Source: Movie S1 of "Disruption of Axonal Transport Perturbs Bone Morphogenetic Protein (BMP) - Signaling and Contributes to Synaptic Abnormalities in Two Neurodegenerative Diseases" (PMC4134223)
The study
The authors use Drosophila larvae to ask how motor proteins (kinesin-1, dynein) and two human disease proteins relate to transport of BMP pathway components in axons and to the neuromuscular synapse. TKV (thick vein) is a BMP receptor.

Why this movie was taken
It is the control, with normal motor levels, for movies of larvae with reduced motors. TKV-GFP is expressed in neurons by a GAL4 driver. Dissected third-instar female larvae were imaged live on an inverted fluorescence microscope (100x oil objective). Single greyscale panel; bright signal is TKV-GFP in larval segmental nerve axons. In the matching figure, cell bodies are to the left and synapses to the right; the same orientation is likely here but not labelled. 150 frames. The caption gives 0.2 s per frame (about 30 s), but the printed clock runs from 0 to 74.5 s (about 0.5 s per frame), so true timing is uncertain. Methods give 0.126 µm per pixel; no scale bar is printed.

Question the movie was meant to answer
Does TKV-GFP move within axons of normal larvae, and if so in which directions, how fast and how continuously?

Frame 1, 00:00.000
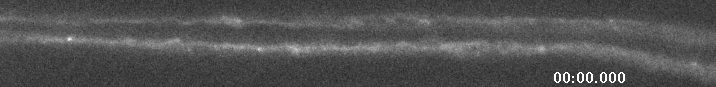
These are motor axons, or bundles of them, in a larval segmental nerve, the long supply line between cell bodies in the ventral nerve cord and synapses on body-wall muscle. TKV is a transmembrane BMP receptor, so it must travel in membrane. From other work, new receptor leaves the Golgi in vesicles that kinesin-1 carries outward along microtubules whose plus ends face the synapse. There, muscle-derived Gbb activates presynaptic receptors, and dynein is thought to return some of them in signalling endosomes, supporting Mad phosphorylation and synapse growth. This control asks how TKV-GFP moves when motor levels are normal.

At the start, TKV-GFP already fills the axons along the whole imaged stretch, so the neurons have exported it well beyond their cell bodies. Two roughly parallel strands carry a continuous, uneven haze, probably receptor in the axonal membrane plus vesicles too small, crowded or out of focus to resolve. A few compact puncta stand out, the brightest toward the presumed cell-body end of one strand, and are likely vesicles or endosomes rich in receptor. Longer bright patches could be clustered or stalled cargo, or simply overlapping axons. One frame cannot tell outgoing from returning or stationary carriers; the coming displacements must do that.

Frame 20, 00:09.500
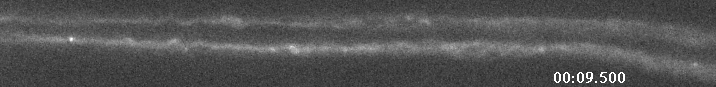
TKV-GFP carriers are being driven along the axon, and one already changes direction. In the lower strand, a small punctum advances about 2.8 µm toward the presumed synaptic end by 6.5 s, as expected of kinesin-1 cargo, and reaches the edge of a bright, stationary patch. It blurs there, then by 9–9.5 s a punctum emerges from that edge moving back toward the cell bodies. This is probably the same carrier reversing, as dynein taking over at an obstacle would produce. The outward run averages 0.43 µm/s by the clock, which is probably right because similar larval-axon movies used 500 ms exposures and 150 frames (PMC7331280); the caption's timing would make it about 1.1 µm/s. Diffusion would not readily give such a directed run.

The brightest punctum behaves differently: it shifts slightly toward the cell-body end, then back past its starting point, covering well under 1 µm. It is probably a tethered endosome or one pulled by opposing motors. The farthest punctum and the bright patches stay put, so moving and nearly stationary receptor pools coexist.

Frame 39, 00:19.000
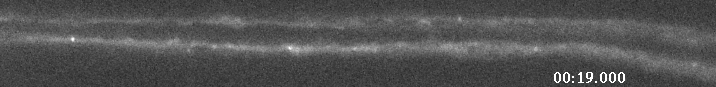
TKV carriers in both strands now move independently, and one in the upper strand sets off toward the presumed cell bodies. That punctum rests until about 15 s, then travels about 2 µm inward by 19 s, gaining speed, as a cargo would once dynein engages. A second upper-strand punctum, closer to the cell bodies, rests until 11 s and then steps about 1 µm outward into a bright patch, where it is lost.

In the lower strand, the punctum that turned back at the mid-strand patch continues inward until about 11–12 s, turns again and runs outward at 0.5–0.6 µm/s to reach the patch by about 16 s. The patch then shows a sharper bright spot, probably this carrier lodged there. Two reversals within 5 s suggest both motor types ride on one vesicle.

The brightest punctum moves about 0.4 µm inward and returns; a tethered endosome could recoil similarly. The distal punctum creeps about 0.7 µm inward by 15 s, at roughly 0.1 µm/s, while the farthest one stays put, so tissue drift does not explain these moves.

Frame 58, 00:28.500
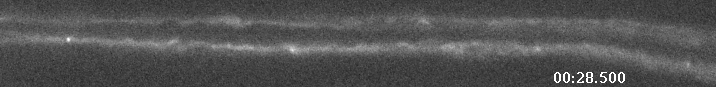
A TKV carrier in the upper strand makes a fast run toward the presumed cell bodies, the direction expected of dynein. It covers about 3 µm between 19 and 22.5 s, close to 0.9 µm/s by the clock and faster than the outward runs so far, then slows and merges with a bright patch near 24 s. Its disappearance is therefore arrival at the patch rather than loss of focus. Nearer the cell bodies, another upper-strand punctum leaves a different patch about 26 s and starts outward, while a dim carrier in the lower strand runs outward at about 0.5 µm/s toward the mid-strand patch. Both directions are thus in use at once.

Other lower-strand carriers make short, slow inward moves. The brightest punctum shifts about 0.5 µm by 24 s and stays; the farthest one, until now still, slides about 0.9 µm inward between 22 and 27 s at roughly 0.2 µm/s. The distal punctum between them only jitters, so the axon as a whole is not shifting. A resting carrier can therefore become mobile, perhaps as a few dyneins briefly win over kinesin-1 or a tether. The sharp spot in the mid-strand patch wavers, with no long run.

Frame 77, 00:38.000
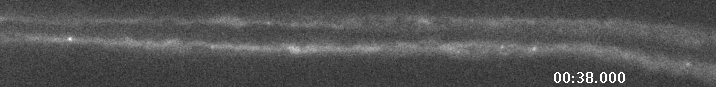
Several TKV carriers now run for micrometres, in both directions and after different rests. In the lower strand, a punctum between the mid-strand patch and the distal punctum stays still until 31 s, then runs outward about 3.3 µm by 38 s with a brief slowing, as if kinesin-1 had engaged on a parked vesicle. Beyond the mid-strand patch, another moves about 2.6 µm toward the presumed cell bodies between 29.5 and 37 s, fast at first, pausing midway. In the upper strand, the carrier that left a patch near 26 s advances a further 3 µm by about 36 s, then slips back about 0.5 µm.

The sharp spot in the mid-strand patch drifts outward and fades by about 33–34 s; a faint track then leads outward from the patch, suggesting that the lodged carrier has been released.

Other carriers barely shift. The distal punctum moves about 0.5 µm inward, the farthest one holds still, and the brightest punctum moves about 0.4 µm outward by 35–36 s. That outward step shows its earlier inward shift was not a lasting return; opposing motors or a flexible tether still fit.

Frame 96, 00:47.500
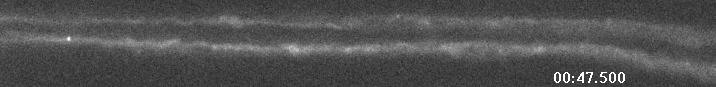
TKV traffic is brisk in both strands, with runs in opposite directions. The longest is in the upper strand: a carrier held near its reversal point until about 38.5 s runs outward about 5.5 µm by 45 s, near 0.8 µm/s by the clock, and can be followed faintly further. In the same strand another emerges from a bright patch at about 41.5 s and moves nearly 3 µm toward the presumed cell bodies at about 0.9 µm/s, then stalls abruptly at 44.5 s. Inward dynein-like runs are therefore at least as fast as outward ones here.

In the lower strand, the carrier leaving the mid-strand patch moves about 3.3 µm outward between 39.5 and 47 s. It pauses at 41–43 s where the inward-moving carrier reaches it, and the combined spot is brighter than either alone. It then continues outward, so the two may be travelling together or the inward one may have passed.

The punctum behind the distal one runs about 4 µm outward at roughly 0.7 µm/s and catches up with it by 44 s; the spot then broadens, as overlapping carriers would. The brightest and farthest puncta stay nearly still.

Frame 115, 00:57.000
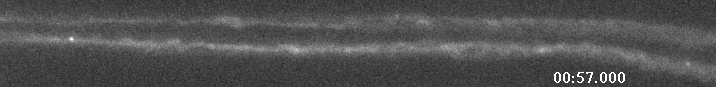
TKV carriers mostly pause during this interval, though one clear outward run continues. The spot that had run outward beyond the mid-strand patch divides by about 48 s: a brighter part stays in place throughout, becoming faint, while a dimmer punctum runs about 3.5 µm toward the presumed synapse by 53 s, near 0.7 µm/s by the clock. Their combined brightness is close to that of the spot before, so two carriers that had met are probably parting, though one endosome could have split. The stalled partner shows that kinesin-1 can advance one cargo past another held at the same place.

In the upper strand, the carrier that had run inward remains stalled. The brightest punctum creeps only 0.3–0.4 µm outward, probably through hindered transport or a relaxing tether, and the farthest punctum and mid-strand patch stay put.

The distal spot, broad at first, becomes compact and bright by 52–55.5 s, about as bright as the distal punctum and the carrier that caught up with it added together. That favours overlap of two carriers over a focus change. By 56–57 s it lengthens outward. No clear run toward the cell bodies is evident.

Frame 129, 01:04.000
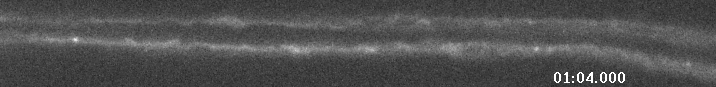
TKV carriers resume directed movement, in both strands and both directions. In the upper strand, a dim carrier appears by about 61 s and runs roughly 3 µm toward the presumed cell bodies by 64 s, about 1 µm/s by the clock, so fast dynein-like transport continues.

In the lower strand, the carrier that had stalled beyond the mid-strand patch starts creeping outward at about 57 s and gains speed after 60.5 s, covering nearly 3 µm in all. It reaches roughly 0.5 µm/s, consistent with kinesin-1 pulling again after a rest of about 10 s.

The distal spot resolves into two by 59.5 s: a brighter punctum about 0.5 µm closer to the cell bodies, which then holds still, and a dimmer one nearly 2 µm beyond it. Their brightnesses still add up to the combined spot, which favours two overlapping carriers drawing apart over fusion, although splitting of one endosome remains possible.

The brightest punctum shifts about 0.3 µm inward, then reverses and travels about 0.7 µm outward, fastest in the final second. This fits opposing motors, with kinesin-1 probably prevailing late. The farthest punctum stays fixed, so tissue drift is unlikely.

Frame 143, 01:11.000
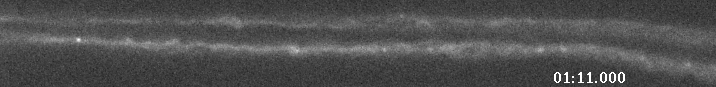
TKV carriers travel both ways, with a long inward run in the upper strand and stop-and-go outward steps in the lower one. The dim upper-strand carrier keeps moving toward the presumed cell bodies, covering a further 6–7 µm by 71 s at nearly 1 µm/s by the clock without a visible reversal, as processive dynein transport would.

In the lower strand, the spot beyond the mid-strand patch sharpens into a compact punctum and advances about 1.6 µm by 69 s, near 0.3–0.4 µm/s, then stops. A dimmer carrier ahead of it, possibly the one that parted from it earlier, runs nearly 3 µm outward. The brightest punctum gains another 0.4 µm by 66.5 s and holds.

In the distal pair, the brighter punctum rests until 67.5 s, then steps about 0.5 µm outward within a second. The dimmer one has already begun to creep; it advances nearly 2 µm overall, mostly between 67 and 70 s, widening their separation from about 1.7 to 3 µm. This strengthens the case for two independent carriers, since one largely outruns the other. Whole-axon drift is unlikely because the farthest punctum and mid-strand patch stay fixed.

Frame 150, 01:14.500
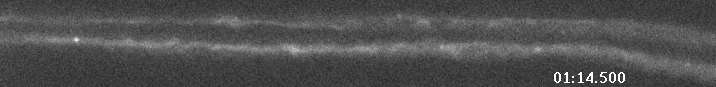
TKV transport ends the movie as it ran throughout, with a few carriers moving among many that rest. In the upper strand, the long inward run carries its dim cargo about 0.6 µm further, to the bright patch nearest the cell bodies by about 73 s, where it can no longer be told apart from the patch. The dim outward runner in the lower strand likewise reaches the next bright patch by about 73 s.

The brightest punctum holds until 72 s, then slips about 0.4 µm toward the presumed cell bodies by 73.5 s. It gives back some of its recent outward gain, which again fits kinesin-1 and dynein pulling against each other, or an elastic tether. The spot beyond the mid-strand patch did not stay stopped: it creeps roughly 0.6 µm outward while fading into the haze. The dimmer member of the distal pair becomes faint after about 72 s, by running on or leaving focus; its brighter partner and the farthest punctum barely move.

Overall, normal axons in this movie carry TKV-GFP both ways, in intermittent runs that can reach about 10 µm in either direction, separated by pauses and reversals.

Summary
Motor neurons export the BMP receptor TKV from the cell body to the synapse, and activated receptor is thought to return in dynein-driven signalling endosomes (PMC5802963). TKV-GFP filled both axon strands as haze, stationary patches and puncta throughout. Carriers ran outward, as expected of kinesin-1, for about 3–7 µm in the lower strand (0–6 s, 31–44 s, 39–53 s, 57–69 s) and about 11 µm in the upper strand (26–48 s, with one short reversal). Inward runs, expected of dynein, were no shorter or slower: about 6 µm in the upper strand at 15–24 s, nearly 3 µm at 41–44 s and about 10 µm at 61–73 s, plus about 3 µm in the lower strand at 29–39 s. One lower-strand carrier reversed twice beside the mid-strand patch before entering it. The brightest punctum moved back and forth and ended less than 1 µm outward of its start. A carrier caught up with the distal punctum by 44 s, and two puncta separated again by 59.5 s. Neighbours stayed fixed during many moves, so tissue drift does not explain them.

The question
Yes: TKV-GFP moves in normal axons, in both directions, and discontinuously. Runs of seconds are broken by pauses or reversals, and some puncta stay almost still for long periods. Outward runs averaged about 0.4–0.8 µm/s by the clock; the clearest inward runs reached about 0.7–1 µm/s. The caption's timing would make all of these 2.5 times faster. The clock is more likely right, since a closely matching larval-axon protocol used 500 ms exposures, 150 frames and a 90 µm field (PMC7331280), but this is not proof. Direction relies on the presumed orientation. Motor identity is inferred from direction, since no motor is labelled. Dim carriers and haze hid many fates, so the balance of outward and inward flux cannot be measured here.

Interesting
1. The brightest punctum made little net progress while dimmer carriers ran micrometres. Larger or receptor-rich endosomes may be tethered or bear balanced opposing motors. The contrast is clear, but the link to brightness is weak with so few carriers. Test: correlate intensity with mobility across many axons, with Rab5 and Rab7 markers.

2. Stationary patches may be stopping points. A carrier turned back from the mid-strand patch, entered it near 16 s, and one left it outward near 34 s; an upper-strand patch received an inward carrier near 24 s and released one near 41 s. Whether the same vesicle entered and left is unknown, and overlapping axons could look similar. Test: sparse labelling, photobleaching of the patch, and imaging with microtubule and mitochondrial markers.

3. Carriers that met stayed together for seconds and then parted: beyond the mid-strand patch from about 41 to 48 s, and at the distal punctum from about 44 to 58 s. Brightness roughly added up before, during and after, which favours overlap or transient linking over fusion. They may share a local obstacle or a track. Confidence is moderate for overlap and low for any interaction. Test: two-colour TKV carriers in sparsely labelled axons.

